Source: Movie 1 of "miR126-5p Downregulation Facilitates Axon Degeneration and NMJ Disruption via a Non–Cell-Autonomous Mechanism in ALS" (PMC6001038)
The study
The authors grow mouse spinal cord explants in microfluidic chambers that keep cell bodies in one compartment and let axons extend through microgrooves into a separate distal compartment. They test how factors applied only to the distal axons, such as the secreted guidance protein Semaphorin 3A (Sema3A), affect these axons.

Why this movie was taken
It is the control condition for a Sema3A treatment. Ventral spinal cord explants come from healthy HB9::GFP mouse embryos (about E11.5-E12), in which GFP (green) is expressed under a motor neuron promoter and so fills motor axons. The view is a single panel of the distal compartment, with no muscle cells present; control medium without added Sema3A was put in this compartment. It is live fluorescence imaging; the paper says axons were imaged for 16 h. The printed clock reads 0 min in the first usable frame and 620 min in the last; the frame interval is not stated. Scale bar 50 µm.

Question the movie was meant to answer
How do distal motor axons behave over hours in control medium, in shape, position, length and continuity?

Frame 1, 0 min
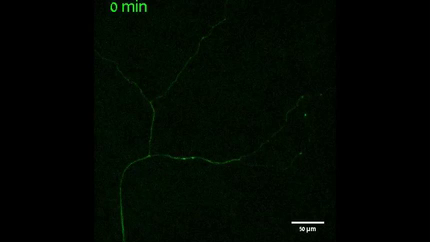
Embryonic motor neurons have sent axons through the microgrooves into this distal chamber, leaving their cell bodies in the other compartment. The axons here depend on microtubule-based transport for supplies, while actin-driven growth cones at their tips explore, advance or retract. HB9-driven GFP fills the cytoplasm, so brightness roughly follows axon calibre and an unbroken line suggests a continuous axon. In other work, Sema3A binding to neuropilin-1/plexin-A receptors collapses growth cones through actin and microtubule disassembly. With no Sema3A added and no muscle present, this movie tests what the axons do by themselves.

At the start the arbor looks intact. A thick stem, probably the proximal side, divides at a sharp junction: one arm soon forks into two long, thin processes, and the other runs sideways before splitting into two fainter ones. These may be collateral branches of one axon or several bundled axons separating; GFP alone cannot tell. The sideways arm carries two bright swellings, probably varicosities holding extra cytoplasm or organelles, and since the shaft runs smoothly through them they are not evidence of degeneration. The finest distal stretches look patchy, but there the GFP is close to background, so gaps need not be breaks. Several processes reach the field edge, hiding their tips, and one frame cannot show whether the visible ends are growing.

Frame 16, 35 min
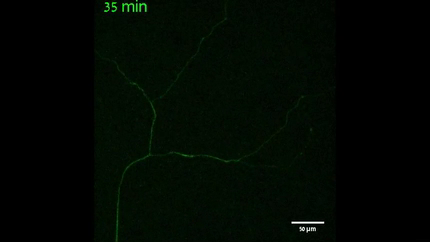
The motor axons hold their branching pattern while the shafts between their branch points shift and bend, as expected if branch points adhere firmly and the stretches between them only loosely. The stem's proximal end slides about 10 µm sideways, mostly in the first 15 min, while its main junction stays put. Changing tension, from actomyosin in the shaft or pulling by growth cones, could drive this. The sideways arm also changes its bends between two nearly fixed branch points.

The two varicosities smooth into a modestly brighter segment by 10 min, so they were probably transient accumulations of cytoplasm or cargo that spread along the shaft, though a focus change could contribute. No break appears in the thicker shafts.

A bright spot between the two distal branches moves about 25 µm toward the fainter branch's visible end, then slows. It might be a retracting tip or cargo in an unresolved process, but it could also be a detached fragment. No clear new outgrowth is visible.

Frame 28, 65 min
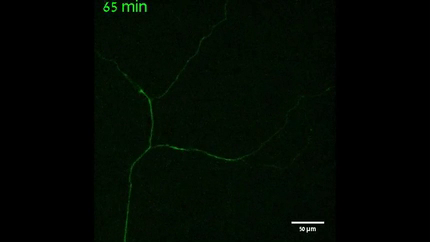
The axon arbor is taking up slack, and the main junction gives way: it slides about 12 µm distally, more than half of that in the last 5 min. This revises my earlier note, since the junction was only temporarily anchored. The stem's proximal end reverses its first slide and swings about 13 µm back, close to where it began, and its rounded bend sharpens into a kink, then partly relaxes as the shaft between junction and distal fork straightens. Tension building until weak adhesions slip would explain this slow-then-fast motion; the forces themselves are not visible.

On one process beyond the fork, a GFP-rich swelling brightens from about 45 min and travels roughly 16 µm back toward the fork, leaving a dimmer but still traceable process. It may be cytoplasm or cargo moving retrogradely, or one axon of a bundle retracting along another.

The isolated spot stays put, and a faint process now appears to reach it, making a detached fragment less likely. The thick shafts show no lasting break.

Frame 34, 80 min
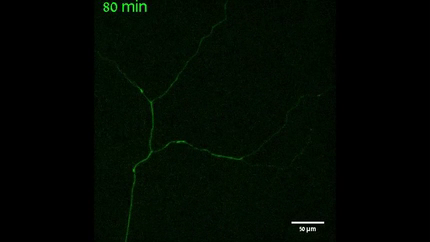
The axon arbor shifts back toward its proximal side, so the junction's earlier distal slide was part of a back-and-forth adjustment. The distal fork moves first, about 4-5 µm by 70 min, and the main junction follows mostly after that, ending about 8 µm back. The shaft joining them keeps nearly the same length, so it is carried along rather than shortened. Just proximal to the junction, the stem folds into an S-shaped bend with a GFP-bright kink, suggesting buckling between points that still adhere; the brightness may be crowded cytoplasm or shaft tilted in depth.

The sideways arm bows outward by roughly 10 µm, and its distal branch point advances about 8 µm, mostly in the first 5 min. If this is a bundle, its two axons may be zippering together; slipping adhesion is the alternative.

The swelling beyond the fork stops travelling, and the process on both sides of it remains traceable. The axons bend and redistribute slack without a lasting break or clear outgrowth.

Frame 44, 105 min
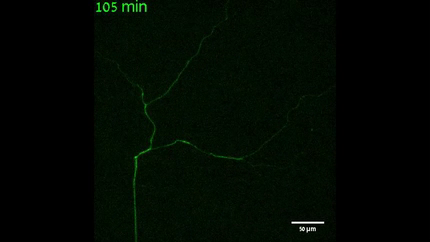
Tension across the motor axon arbor keeps being redistributed, first in the stem and then abruptly at the distal fork. The stem's proximal portion swings about 15 µm sideways. Its GFP-bright kink moves sideways too, then from about 90 min travels distally, ending some 20 µm nearer the main junction, which shifts only about 5 µm. The S-bend between them straightens, so slack is leaving this stretch. Either the bend is migrating along the shaft or more shaft is being fed in from the proximal side; GFP cannot separate these.

The distal fork barely moves until 100 min, then slips about 8 µm proximally and sideways within 5 min. The shaft behind it bows rather than obviously shortening, as if an adhesion let go under compression or a pull.

The swelling beyond the fork fades into a longer, modestly bright segment with the process still traceable, favouring mobile cytoplasm or cargo over a retracting tip. The faint process to the isolated spot sinks toward background, so that link remains uncertain. The main shafts stay continuous.

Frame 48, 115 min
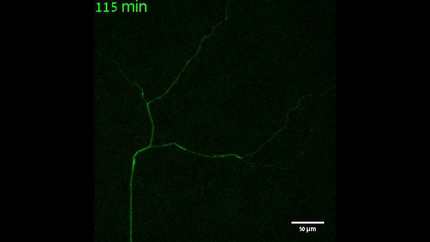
The axon arbor tightens again: the distal fork slides about 4 µm distally, mostly by 110 min, recovering about half of its abrupt slip, and the bowed shaft behind it straightens. That is what a flexible, still-attached shaft would do when pulled taut or elastically recoiling. The stem's proximal portion springs back 8-9 µm in the first 5 min, undoing more than half of its preceding swing, then holds, and its sharp kink relaxes into a rounded bend by 115 min. Recoil at the fork and in the stem within the same 5 min suggests that one release of tension reached both. The brightest GFP now lies slightly proximal to that bend, which favours crowded cytoplasm over shaft tilt, though weakly.

The sideways arm rearranges slack too. Its crest moves roughly 6 µm back toward the main junction, while a new small bend forms near the almost stationary distal branch point, mainly after 110 min.

The isolated spot stays in place. A faint segment of the dim distal branch is visible, but too close to background to claim growth. The main shafts remain continuous.

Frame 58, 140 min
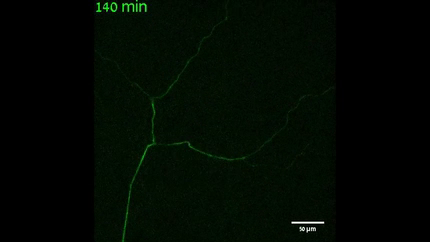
The axon arbor keeps shifting slack distally, first in the stem and then suddenly in both arms. The stem swings about 12 µm sideways at its proximal end but pivots at a newly evident bend that hardly moves, probably an adhesion. Distal to it the rounded corner straightens, the remaining corner moves close to the main junction, and the junction shifts about 6 µm distally. Shaft length along this stretch barely changes, favouring straightening over growth. The bright GFP there spreads out as the bend relaxes.

The distal fork slips back about 5 µm by 125 min, then moves roughly 12 µm distally, mostly after 135 min. The shaft behind it seems to lengthen slightly yet becomes wavy, so stretching alone fits poorly; two bundled axons zippering, or shaft fed in, fits better.

The sideways arm's GFP-bright bend travels about 20 µm distally by 130 min, then folds into a hook after 135 min, suggesting local buckling. The dimmest branches are easier to trace, but new growth cannot be claimed. The main shafts remain continuous.

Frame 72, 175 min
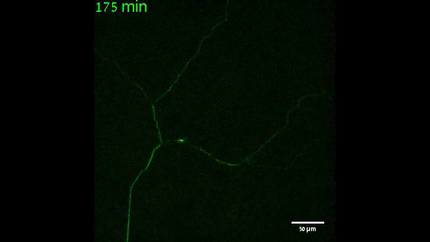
The sideways axon arm stops merely shifting slack and concentrates its cytoplasm. Its hook tightens into an arch by 155 min, then a compact GFP-bright spot by 170 min, while the shaft on both sides dims, with a near-gap just distal to the spot. Cytoplasm may be pooling as the flanks thin, or one bundled axon may be retracting behind a bulb; early beading or a break is possible, as is a fold leaving focus. This arm's continuity is now uncertain. The spot lies about 20 µm closer to the main junction than the hook did, partly because the junction moves about 10 µm toward it.

At about 170 min, the last 15 µm of the arm's brighter daughter branch drops out at the field edge while the rest of that branch keeps its brightness. Retraction is possible, but the background there darkens at the same moment and image detail is being lost, so withdrawal cannot be claimed.

Elsewhere, the distal fork slips about 6 µm proximally and its adjoining shaft straightens by 175 min. The stem pivots at its stable bend, probably an adhesion, and buckles distal to it, remaining continuous.

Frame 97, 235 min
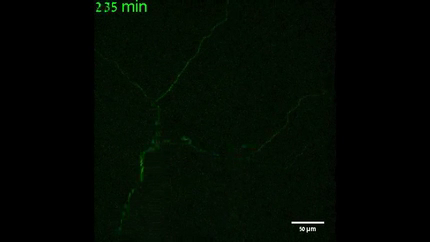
The stem lets go of an adhesion while the motor axons' thick shafts lose their uniform GFP filling, so fine continuity can no longer be judged. The stem's stable bend holds until about 205 min, then straightens by 215 min. Its proximal end swings about 12 µm sideways, and by 235 min a sharp new corner forms near the main junction, so that anchor was temporary.

Patchiness appears first near the old bend by 195-205 min, then along the stem, the shaft to the distal fork and the sideways arm's distal half. Early beading or fragmentation is possible, but the pieces stay aligned along one path and never round up into beads. Weak signal broken up by video compression is more likely. The fine distal branches cannot testify either way: they stay frozen in almost every detail from 180 min, as a held-over image would, so their steadiness does not show that the living processes stood still.

The compact spot reopens into a small hook, so it was more probably a tight fold than the retraction bulb I suggested.

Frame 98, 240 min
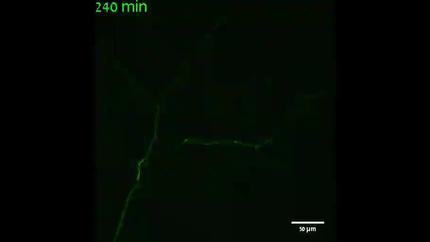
The motor axon stem has not fragmented. Its GFP can again be traced from the proximal side, past the main junction and toward the distal fork, with only slight dimming just proximal to its bright bend. This weakens the beading or breakage I raised at 235 min; most of that patchiness was probably video compression.

The stem carries a small GFP-bright kink, with a nearly straight oblique shaft running from it to the junction instead of the sharp corner, so slack has probably been pulled out of this stretch. The sideways arm also lies almost straight, its sag gone and its hook reduced to a bright spot, consistent with tightening between attachments. Its filled shaft reaches roughly 20 µm farther from the main junction than at 175 min, so its branch point has probably moved distally too, by zippering of the daughters or by lengthening. The image refresh may have revealed earlier movement, so a 5 min timing is unsafe.

The arm's roughly 40 µm link to the junction is undetectable: very thin or severed remains open. All the fine distal branches fade together, with faint traces along their old paths, which fits lost image detail better than simultaneous retraction.

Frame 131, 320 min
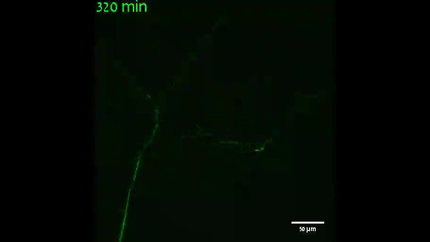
The motor axon stem releases its stored bend, while the sideways arm loses its even GFP filling. The stem's proximal end first swings about 5 µm sideways until 280 min, its kink moving with it, then reverses by roughly 13 µm. The kink rounds off and is nearly straight by 320 min, leaving a gentle curve below the distal fork. Tension pulling out slack, or release of an adhesion, would explain this; the stem remains traceable, further weakening the idea that it had broken.

The sideways arm is nearly even until 250 min. From 265 min GFP concentrates near its distal branch point, and from 280 min its proximal half dims. It breaks up into several bright points, then a short bent segment among faint pieces. Cytoplasm shifting distally or fragmentation of a severed arm could cause this, but defocus and compression may exaggerate the gaps. Its link to the junction stays undetectable.

A small GFP spot, probably a varicosity, brightens just beyond the fork and stays in place.

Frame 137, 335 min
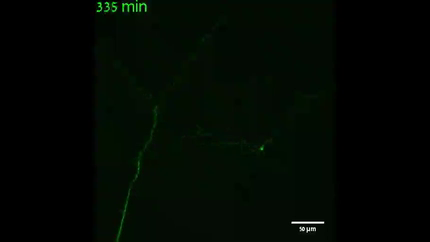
The motor axon stem transfers slack proximally, then takes much of it back. In the first 5 min, the bow below the distal fork flattens by about 6 µm, while a stretch closer to the cell bodies bulges about 8 µm the opposite way and forms a shallow S-bend. A point just proximal to this bend moves much less, so it is probably an adhesion against which the flexible shaft buckles. By 335 min the bulge has flattened again along its proximal part and the bow has partly returned, as expected of an elastic shaft between attachments. The stem beyond it swings only about 4 µm sideways at its proximal end, mainly after 325 min, too late to have started the bend. The shaft remains traceable despite uneven GFP.

In the sideways arm, GFP gathers from a short bent segment into a compact spot near the distal branch point by 325 min, while the middle segment thins. Retraction into a bulb or cytoplasm pooling in a degenerating fragment could explain this; a tight fold is also possible.

The small spot beyond the fork fades by 330 min, so the varicosity I suggested was short-lived or moved out of focus.

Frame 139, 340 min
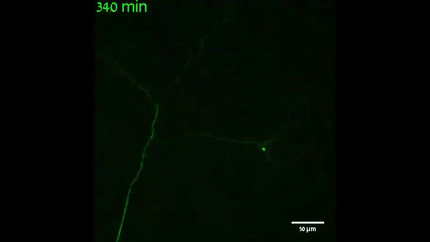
The sideways axon arm has not broken into pieces. Its GFP now forms a thin, nearly continuous line to the distal branch point, where two faint daughter processes also remain. This weakens my earlier fragmentation reading: video compression probably exaggerated many of those gaps. A short faint stub leaves the main junction toward the arm, so part of their link may persist, but roughly 35 µm between them is still undetectable and could be very thin or severed. The GFP-bright spot stays compact beside the branch point. With thin shaft still leading to it, local pooling of cytoplasm or cargo fits better than retraction of the whole arm, though one axon of a bundle could still be retracting. The branch point, clear again, lies about 175 µm from the main junction, some 35-40 µm farther than at 175 min, the opposite of withdrawal; the two daughters may be zippering together.

The stem's shallow S-bend persists, its distal part shifting only about 6 µm farther in the direction of the bulge while the probable adhesion proximal to it holds. One distal branch is again traceable beyond the fork along its old path, so this is recovered detail rather than regrowth. Because the image refreshed, some movement may be older than 5 min.

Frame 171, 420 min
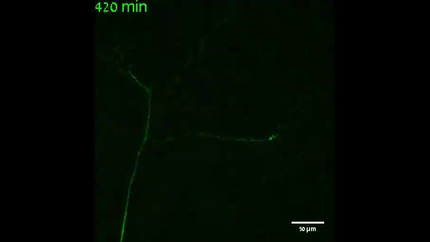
The motor axon shaft beyond the main junction swings sideways and its GFP-rich corner at the fork then slides out along one branch. The shaft bows about 13 µm to one side by 360 min and partly swings back by 385 min. Between 350 and 380 min its GFP-rich part lengthens by roughly 20 µm, carrying the corner distally. At 365-380 min it ends in a small bright tip; from 390 min a GFP-rich stretch turns onto the shorter, more visible of the two branches beyond the fork, reaching about 40 µm along it by 420 min. The whole route from the main junction to where that branch leaves the field stays near 180 µm, so the corner's advance needs no new axon along it. Two axons zippering together would do this; in olfactory explants such a junction moves at about 1 µm/min (PMC5478281), close to the pace here. Faint parallel strands at about 400-405 min support a second axon, and its growth cone using the older process as a track, or cytoplasm refilling a thin branch, remains possible.

The sideways arm's bright spot holds until 365 min, then shifts almost 20 µm toward the arm's line and becomes a small cluster. The distal shaft brightens and straightens, so the spot is not retracting toward the stem; cargo redistribution fits better, though local beading remains possible. The arm's junction link stays unresolved.

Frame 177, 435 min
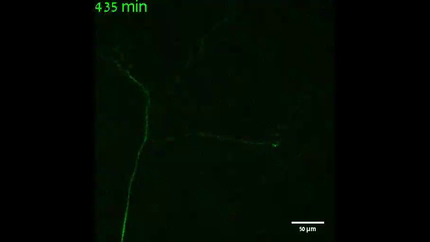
The motor axon's GFP-rich stretch beyond the fork lengthens by about 25 µm by 430 min, then makes no clear further gain. Its end first points to one side of the older branch, then swings roughly 10 µm onto that branch's faint path. Growth along an existing process remains possible, but about 2.5 µm/min is fast for sustained growth cone advance, so cytoplasm or cargo refilling a thin branch now looks at least as likely. The fork slips about 7 µm proximally by 430 min, then its corner rounds off while the main junction and stem hold still, suggesting slack or weakened adhesion at the fork only.

The sideways arm pivots about a fixed point midway along it, its distal end swinging about 10 µm sideways. The bright cluster becomes a continuous streak, weakening the beading idea, then compacts after 430 min into a spot about 6 µm farther distally. Slipping distal adhesion or a pull from a daughter branch would explain this better than retraction.

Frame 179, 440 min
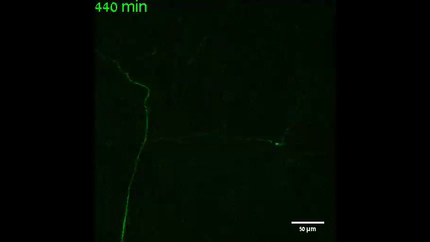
The motor axon shaft buckles gently around the distal fork while the stem and main junction hold still. An S-bend now lies just proximal to the fork's rounded corner, and the GFP-rich stretch beyond it sags about 5-6 µm, as expected if a flexible shaft takes up slack between points that still adhere. Because the image refreshed, some of this bending may be older than 5 min.

Beyond a small GFP-bright point, probably a varicosity or short side process, the axon continues as a thin line along the older branch to the field edge. The GFP-rich stretch therefore has no obvious free tip, which further favours refilling or bundling over the growth cone advance I proposed.

The sideways arm now shows a faint line leading back almost to the main junction, making the severed link I kept open less likely, although its middle is very dim. Its bright spot shifts only about 3 µm and leads into a faint daughter process, consistent with cytoplasm or cargo gathered at the branch point rather than a retraction bulb.

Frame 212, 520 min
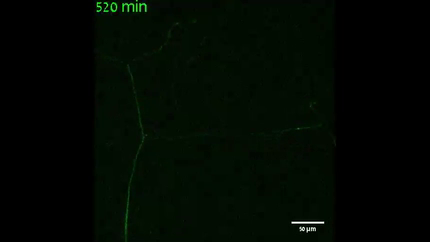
The motor axons now give the best evidence of outgrowth so far. A GFP-bright tip lies beyond the fork on a new path between the two original branches. It barely moves until about 455 min, then advances in steps until 495 min. It covers roughly 60 µm at about 1.5 µm/min and leaves a beaded but aligned process leading back toward the GFP-rich branch. That pace and new path suit an actin-driven growth cone with microtubules following, although transported cytoplasm filling a thin process is not excluded. A fainter spot beyond it at 520 min may be the new tip.

The shaft's S-bend straightens stepwise until it runs taut from the main junction to where the branches now diverge, about 45 µm beyond the old fork corner. The branches may be zippering, with growth cone traction pulling out slack.

The sideways arm's GFP-rich end advances about 65 µm, mostly after 480 min, and its daughters appear to diverge farther out. This favours zippering or extension over retraction, though its dim middle remains poorly resolved.

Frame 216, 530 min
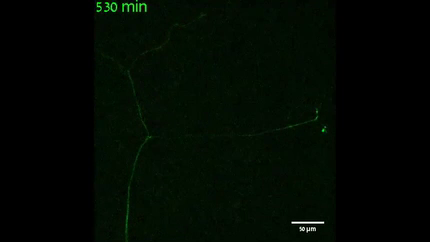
The motor axon arbor now extends one tip while GFP beside the sideways arm's end pulls back. On the new process beyond the fork, the spot I suggested as the new tip advances roughly 20 µm, mostly by 525 min, and by 530 min a continuous thin process leads back from it almost to the point where the branches diverge. This strengthens outgrowth, probably led by a growth cone, and the earlier beading was probably video compression. The image refresh makes exact rates unsafe.

Beyond the sideways arm's branch point, one daughter's GFP-bright end moves about 25 µm back toward that point after 525 min and becomes a compact bulb. Loss of distal adhesion and actomyosin contraction would explain such fast retraction, but no process can be traced between bulb and arm, so a detached fragment is equally possible. The branch point shifts about 11 µm toward the other daughter, as expected if opposing tension drops.

The main junction is drawn about 7 µm toward this arm, bowing the still-continuous stem. The pull suggests mechanical continuity through the arm's dim middle. If the bulb is a retracting end, local loss occurs here without added Sema3A.

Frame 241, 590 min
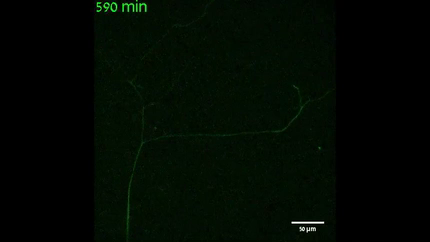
The axon arbor redistributes tension while one tip keeps growing. The new process's tip advances about 20-25 µm, pauses or slips slightly back near 555 min, and reaches the field edge by about 575 min, averaging 0.5 µm/min, which further supports growth-cone-led outgrowth.

The sideways arm's GFP evens out until its shaft is continuous from the main junction, so it was not severed. Its branch point shifts roughly 30 µm and nearly settles from 570 min, while a bend behind it migrates proximally. One daughter is traceable to the field edge where the brighter daughter originally left, and another curves back. The route from junction to that exit is about 320 µm, no longer than the 336 µm at the start, so refilling and zippering of the daughters explain it better than growth.

The bright bulb nears the arm until about 545 min, then wanders away with no process attached, making a detached fragment likelier than the retracting tip I proposed.

The main junction moves about 13 µm proximally, straightening the stem. After 560 min a faint branch becomes clear about 50 µm nearer than the present divergence. It follows the original longer branch's path from close to the original fork, so that branch probably survived unseen while the GFP-rich axon took a different course.

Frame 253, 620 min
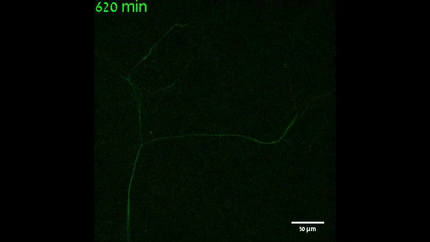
The motor axon arbor keeps exploring and retracting locally, while the stem and main junction stay almost still. The sideways arm buckles: its branch point slips about 20 µm proximally by 605 min, then sideways, and the shaft sags almost 20 µm, consistent with a released distal adhesion feeding slack backward. Its curled daughter dims, then reappears as a thin process whose spot-like end advances about 16 µm after 605 min. At roughly 1 µm/min, this fits growth-cone advance, though early dimness makes its path uncertain.

The process that had grown out to the field edge now loses ground: its visible end withdraws about 50 µm after 600 min, slowing by 620 min, while GFP brightens closer to the fork. This suggests that the same axon tip retracts soon after advancing; fading could contribute. The original longer branch stays faintly traceable along its first path. Beyond the junction, the shaft refills to the fork, so the dim link was not broken.

The isolated bulb drifts, disperses and vanishes by 610 min, favouring a detached fragment. Over the movie, these control axons remodel continuously without lasting breakage of the main shafts or wholesale collapse.

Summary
Embryonic motor neurons keep these axons supplied by microtubule transport, while growth cones, adhesions and shaft tension shape the arbor. From 0 to 140 min, slack moves among the stem, distal fork and sideways arm: shafts buckle, straighten and swing back and forth, and attachment points hold and then slip. From 155 to 435 min, GFP in the sideways arm becomes uneven and its link to the junction disappears. Traceable shafts at 440 and 590 min show that neither the stem nor the arm was severed, and video compression probably created many of the gaps.

From 350 min, GFP-rich shaft slides out past the old fork, probably by bundling or refilling, since the route to the field edge does not lengthen. The best candidate for outgrowth is a tip on a new path that advances about 60 µm at 455-495 min and, in better-resolved frames, reaches the field edge by about 575 min. The same process then withdraws about 50 µm at 600-620 min. A bright bulb, probably a detached fragment, vanishes by 610 min. At 620 min the stem and both main arms persist.

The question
In control medium, distal motor axons remain continuous in their main shafts for about 10 h while changing shape and position. Their bends, junctions and branch points shift by tens of micrometres, and at least one end both advances and withdraws. Net change in the whole arbor cannot be measured because several tips leave the field, but the two routes that could be followed to the field edge do not lengthen.

The movie answers the question partly. Frames at 0, 115 and 620 min clearly show persistence and rearrangement; those at 440, 530 and 590 min support recovered continuity and local growth or retraction. Frames from about 195 to 435 min, and many up to 520 min, are too degraded to judge fine continuity. The companion Sema3A movie differs plainly: its axons turn into rows of rounded beads along their paths between about 275 and 365 min, which no well-resolved control frame shows. One field of each cannot establish the size of Sema3A's effect.

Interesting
1. The sideways arm's branch point moves about 100 µm farther from the main junction between 0 and 620 min, yet the route from junction through branch point to the field edge stays near 330 µm. I therefore favour zippering of two axons over lengthening. In olfactory explants, zipper junctions move at about 1 µm/min, set by adhesion against tension (PMC5478281). Sparse two-colour labelling would test this, and blocking NCAM or L1 should slow it.

2. The original longer branch fades from view, yet is still found on its first path at 620 min, while another process leaves the shaft farther out along a new path. That new process may be a second axon that used the older branch as a track, or a new collateral. Confidence is moderate that the old branch survived and low about the new one's origin. Single-axon labelling with a membrane marker and a microtubule plus-end reporter would test this.

3. Bends repeatedly form, travel and relax, and junctions slip suddenly after holding still. Stage drift is not the cause, because the old branch keeps its place to within a few micrometres. Intermittent adhesion under axonal tension could explain this; I am confident of the motion but less so of the cause. Laminin patterning and laser cutting could test it. Myosin II inhibition may be less decisive, since in olfactory explants blebbistatin steadied the network without visibly changing axon tension (PMC5478281).

